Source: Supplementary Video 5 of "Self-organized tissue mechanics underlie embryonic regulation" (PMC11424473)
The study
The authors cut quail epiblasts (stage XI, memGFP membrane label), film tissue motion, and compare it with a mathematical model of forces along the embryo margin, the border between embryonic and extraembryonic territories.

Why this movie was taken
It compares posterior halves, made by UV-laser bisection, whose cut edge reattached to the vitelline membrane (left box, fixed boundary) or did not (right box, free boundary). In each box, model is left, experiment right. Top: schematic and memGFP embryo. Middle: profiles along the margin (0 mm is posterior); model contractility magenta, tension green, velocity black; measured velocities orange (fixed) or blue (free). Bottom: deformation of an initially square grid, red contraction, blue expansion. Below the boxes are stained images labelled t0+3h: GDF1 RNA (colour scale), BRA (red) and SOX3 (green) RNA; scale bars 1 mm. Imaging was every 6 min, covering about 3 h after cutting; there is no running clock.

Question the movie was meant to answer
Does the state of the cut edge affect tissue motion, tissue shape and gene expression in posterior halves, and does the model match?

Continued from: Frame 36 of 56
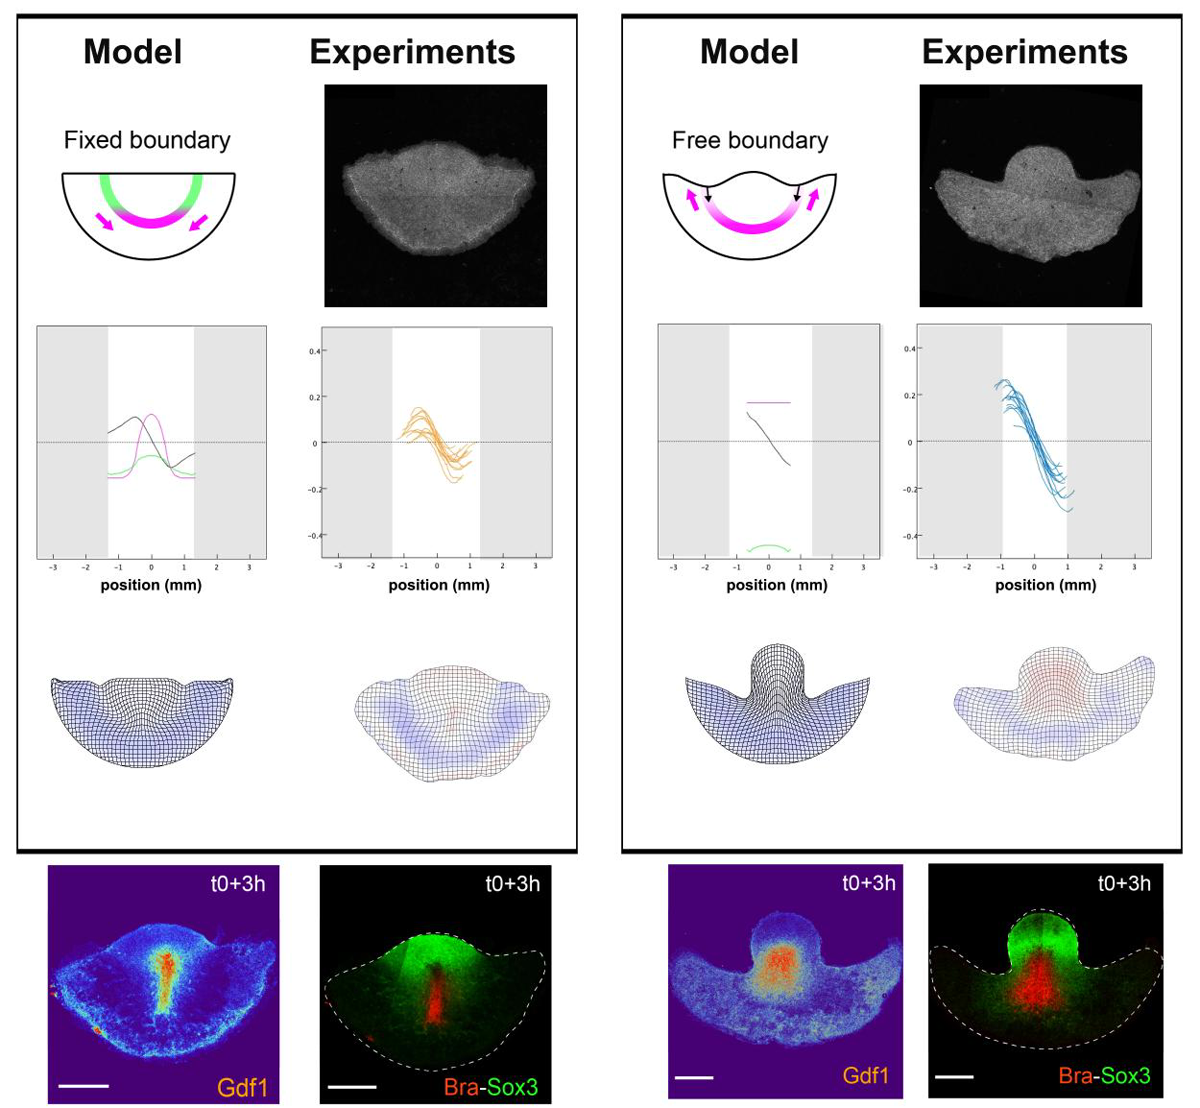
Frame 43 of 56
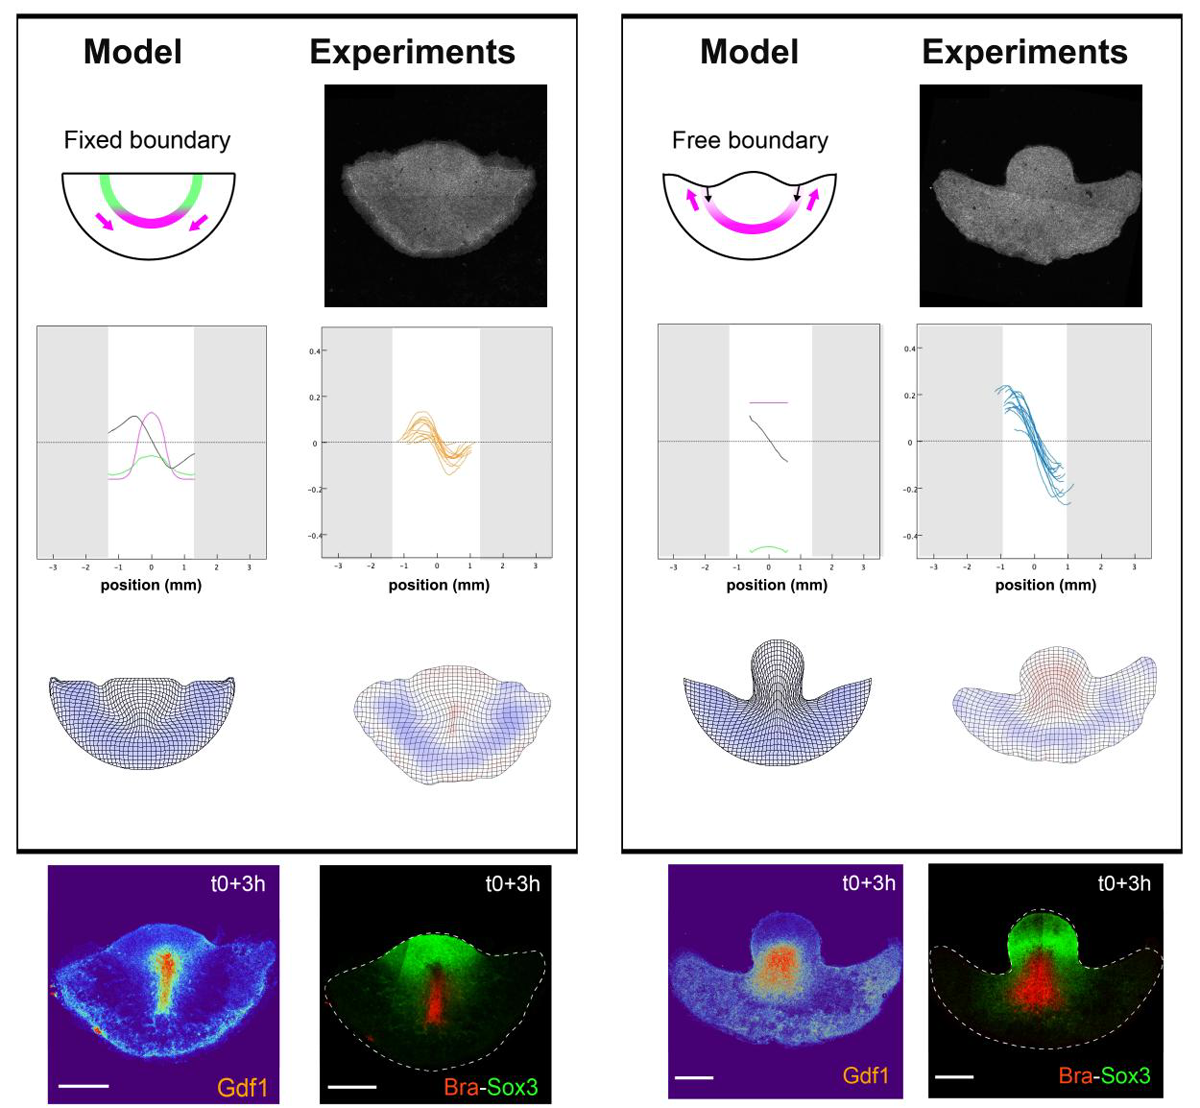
The anchored margin holds its pattern and now concentrates area loss at the midline. Contraction intensifies into a narrow strip while the surrounding U-shaped band keeps expanding, so tissue pulled in from both sides is probably compacting, or leaving the surface by ingression, where the streak forms. The strip resembles the slender GDF1/BRA domain in the 3 h stain, although the grid cannot show cell identity. The model's contractility barely changes, at about 0.13 with flanks near −0.16. The measured profiles now cluster below about 0.14 and more of them fall to zero laterally, so the real ends look increasingly held.

The free margin begins to slow in the real embryos too, with its fastest convergence easing from about 0.26–0.3 to 0.24–0.27, perhaps as the surrounding tissue resists further shortening. In the model, the margin shortens to about ±0.6 mm at unchanged contractility, so its ends slow with its length. Contraction remains broad under the real bulge rather than forming a strip, partly overlapping where the broader GDF1 domain lies at 3 h.

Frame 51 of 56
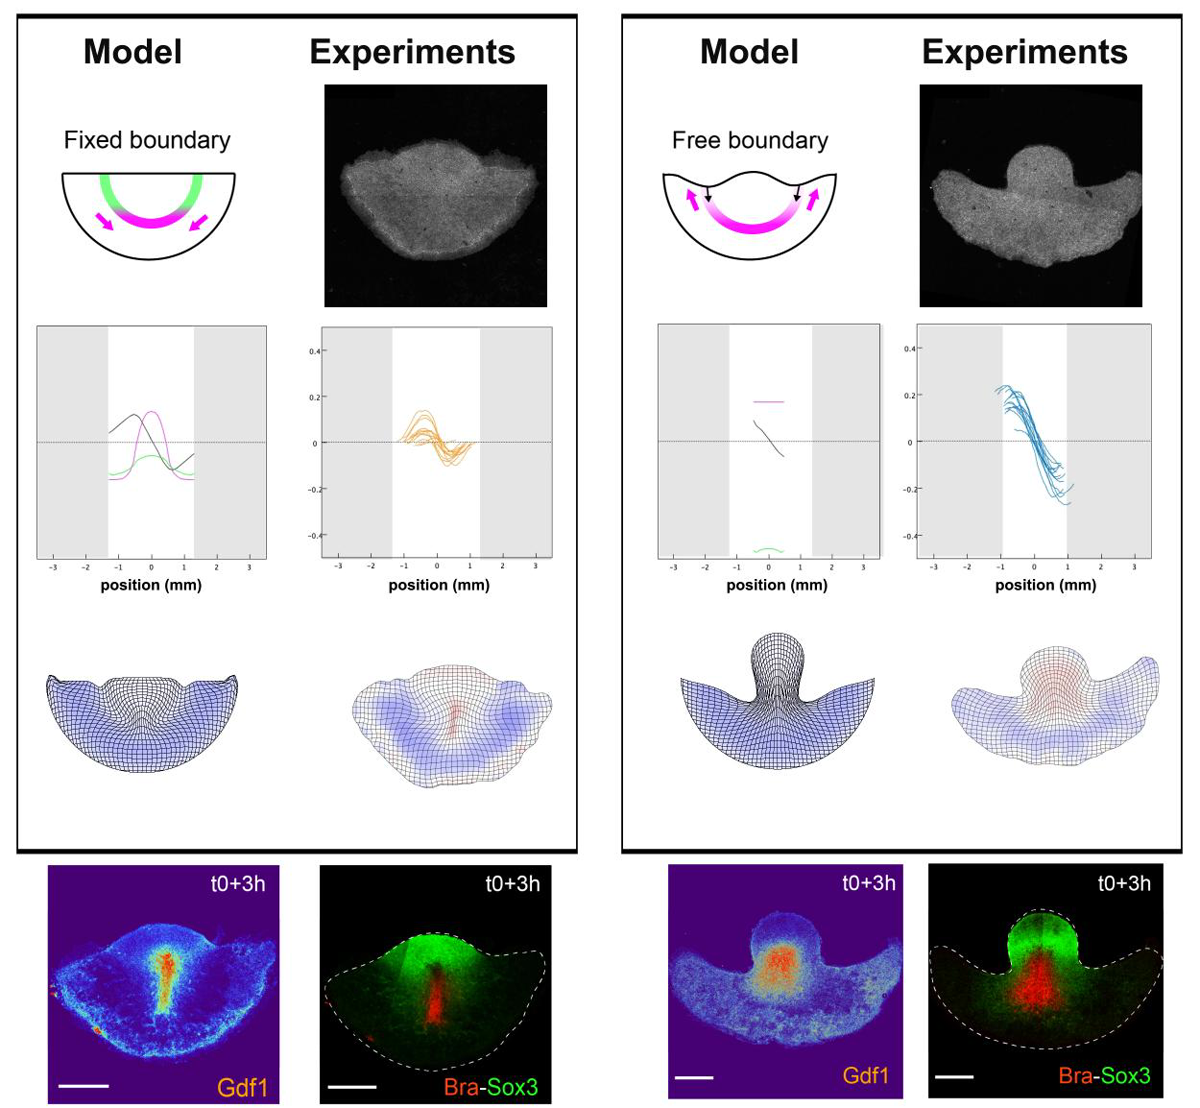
The anchored margin keeps its polarized pattern while tissue goes on losing area at the midline. The contracting strip becomes longer and about 40% stronger, and the surrounding U-shaped band widens and deepens, so the half still gains about 5% in area overall. Margin convergence nevertheless weakens: a couple of embryos hold near 0.14, while most are well below that and the opposite flank has eased to about −0.10. Its peak now lies about 0.4 mm from the midline and it fades almost to zero laterally. The model has plateaued instead, its stretched flanks and contractile core balancing. Real halves may be meeting growing resistance, or midline area loss may now depend less on margin convergence, for example because cells are already ingressing there.

The model's free margin goes on shortening, to about ±0.47 mm, with near-uniform contractility around 0.17, so it pinches the neck of an ever taller bulge. The real bulge no longer narrows and is hardly pinched at its base, but the notches deepen by about another tenth. The measured free-edge curves are unchanged throughout this interval, probably because the data are held at their last time point, so they cannot show whether convergence was sustained.

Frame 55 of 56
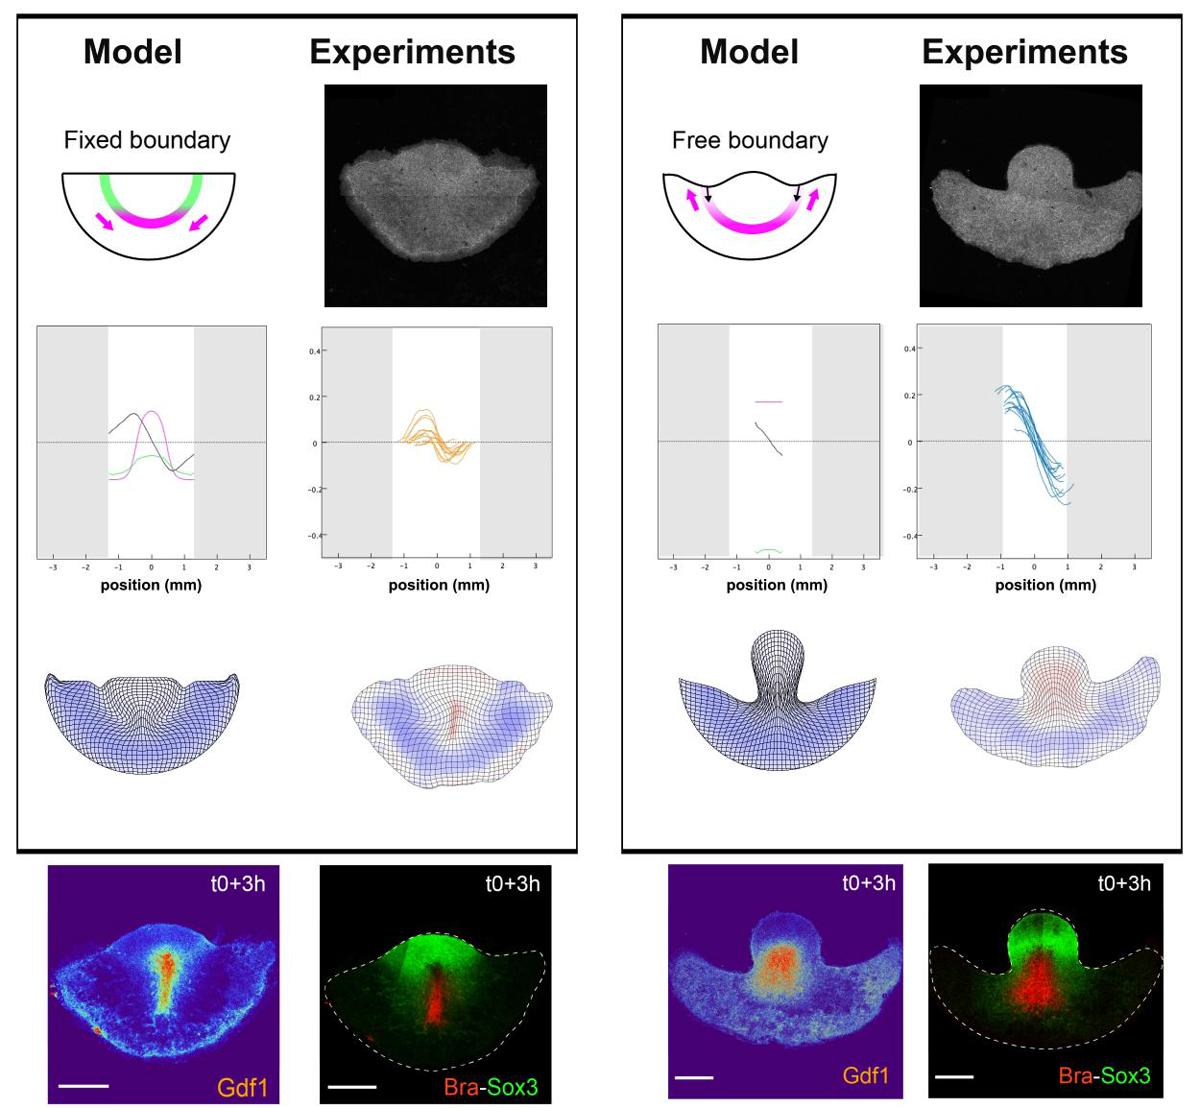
Both halves keep their edge-dependent patterns to the end, although the tissue has not stopped: each half still gains about 2% in area over this short interval, as fast as before, probably through continued extraembryonic spreading. The anchored margin keeps its contractile posterior core between stretched flanks, with the fastest measured convergence still near 0.14, peaking about 0.4 mm from the midline, and area loss strengthens slightly in the narrow midline strip. The model's free margin creeps to about ±0.45 mm at unchanged contractility, its ends slowing as it shortens. The real notches deepen slightly, to just over twice their starting depth, while the real free profiles remain frozen, so late slowing cannot be judged.

Overall, the model captures the contrast between polarized and near-uniform contraction, but overpredicts shortening and bulging when the edge is free, probably because it underestimates surrounding resistance. The 3 h stains parallel the motion: a slender GDF1/BRA streak when anchored, a broad domain when free, consistent with tension limiting the inducing territory, though these endpoints cannot show how.

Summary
The contractile margin of the quail epiblast draws tissue toward the posterior. In the authors' model, contractility sustains itself and raises tension, while tension suppresses both contractility and GDF1 (scheme in Supplementary Video 1). Times assume that the 56 frames span about 3 h evenly.

With an anchored cut edge, the model's contractility first collapses (within about 45 min), then recovers posteriorly while the flanks weaken (about 1.5 h) and plateaus after about 2 h. Measured motion is variable at first, with two or three very fast embryos, then converges on this pattern: slower, peaking about 0.4–0.5 mm from the midline and fading laterally. Tissue loses area in a midline strip that strengthens to the end, while a surrounding U-shaped band expands; the half gains about 25% in area.

With a free edge, the modelled margin becomes uniformly contractile by about 45 min and shortens throughout. Measured profiles become steep and nearly linear, fastest around 1.5–2 h. The memGFP half first loses about 2% of its area, then gains. Its bulge narrows into a knob, mostly by about 1.5 h, but the notches beside it keep deepening, to about twice their starting depth. The measured curves are identical from frame 41 (about 2.2 h), so late motion is unknown.

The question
The movie answers this partly. Motion clearly differs with the edge: by frame 29, and most clearly in frame 43, fixed profiles are polarized and fade laterally, whereas free profiles are steep across most of the margin. Shape differs too: both cut edges start with a similar bow, but only the free one forms a knob (frames 15–55), while the fixed bow stays as deep as it began. The model captures both contrasts, but it exaggerates bulge height (at the end about 0.36 of the half's width, against about 0.22 in the embryo), starts free convergence near zero (frame 1) and shows no marked area loss at the fixed midline (frame 55). Gene expression is only correlated: single 3 h images show a slender GDF1/BRA streak about 0.3 mm wide when fixed and a domain nearly 1 mm wide, and not shorter, when free. Contractility and tension are model outputs, not measurements.

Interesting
The fixed half loses area in a midline strip resembling the GDF1/BRA streak, whereas this free half loses it broadly within and beneath the bulge. The difference may be partly one of timing or embryo: in Supplementary Video 6 another free half also forms a midline contraction, broad at first, that narrows and lengthens over about 3 h. Altered ingression, intercalation or apical constriction could each contribute. Tracking memGFP cell areas and ingression in several halves of each kind, followed by BRA staining of the same embryos, would test it.

The fastest fixed embryos slow over the first 1.5–2 h. Perhaps their edges anchor late and they first behave like free halves. I am moderately unsure, since gradual feedback could also explain it. Filming edge attachment alongside motion, or releasing an anchored edge by a second cut, would separate these.

Thin, ragged tissue advances along the fixed cut edge beside the bulge almost from the start and nearly doubles in width by the end, whereas the free edge stays almost bare. At the normal blastoderm rim in chick, edge cells crawl over the vitelline membrane with lamellipodia and filopodia [PMC9490332]. Cells at the cut edge may be doing the same, adding active pull rather than passive anchorage. That is tentative, because the pull itself is not measured. High-magnification imaging of protrusions and local inhibition of edge-cell motility would test it.

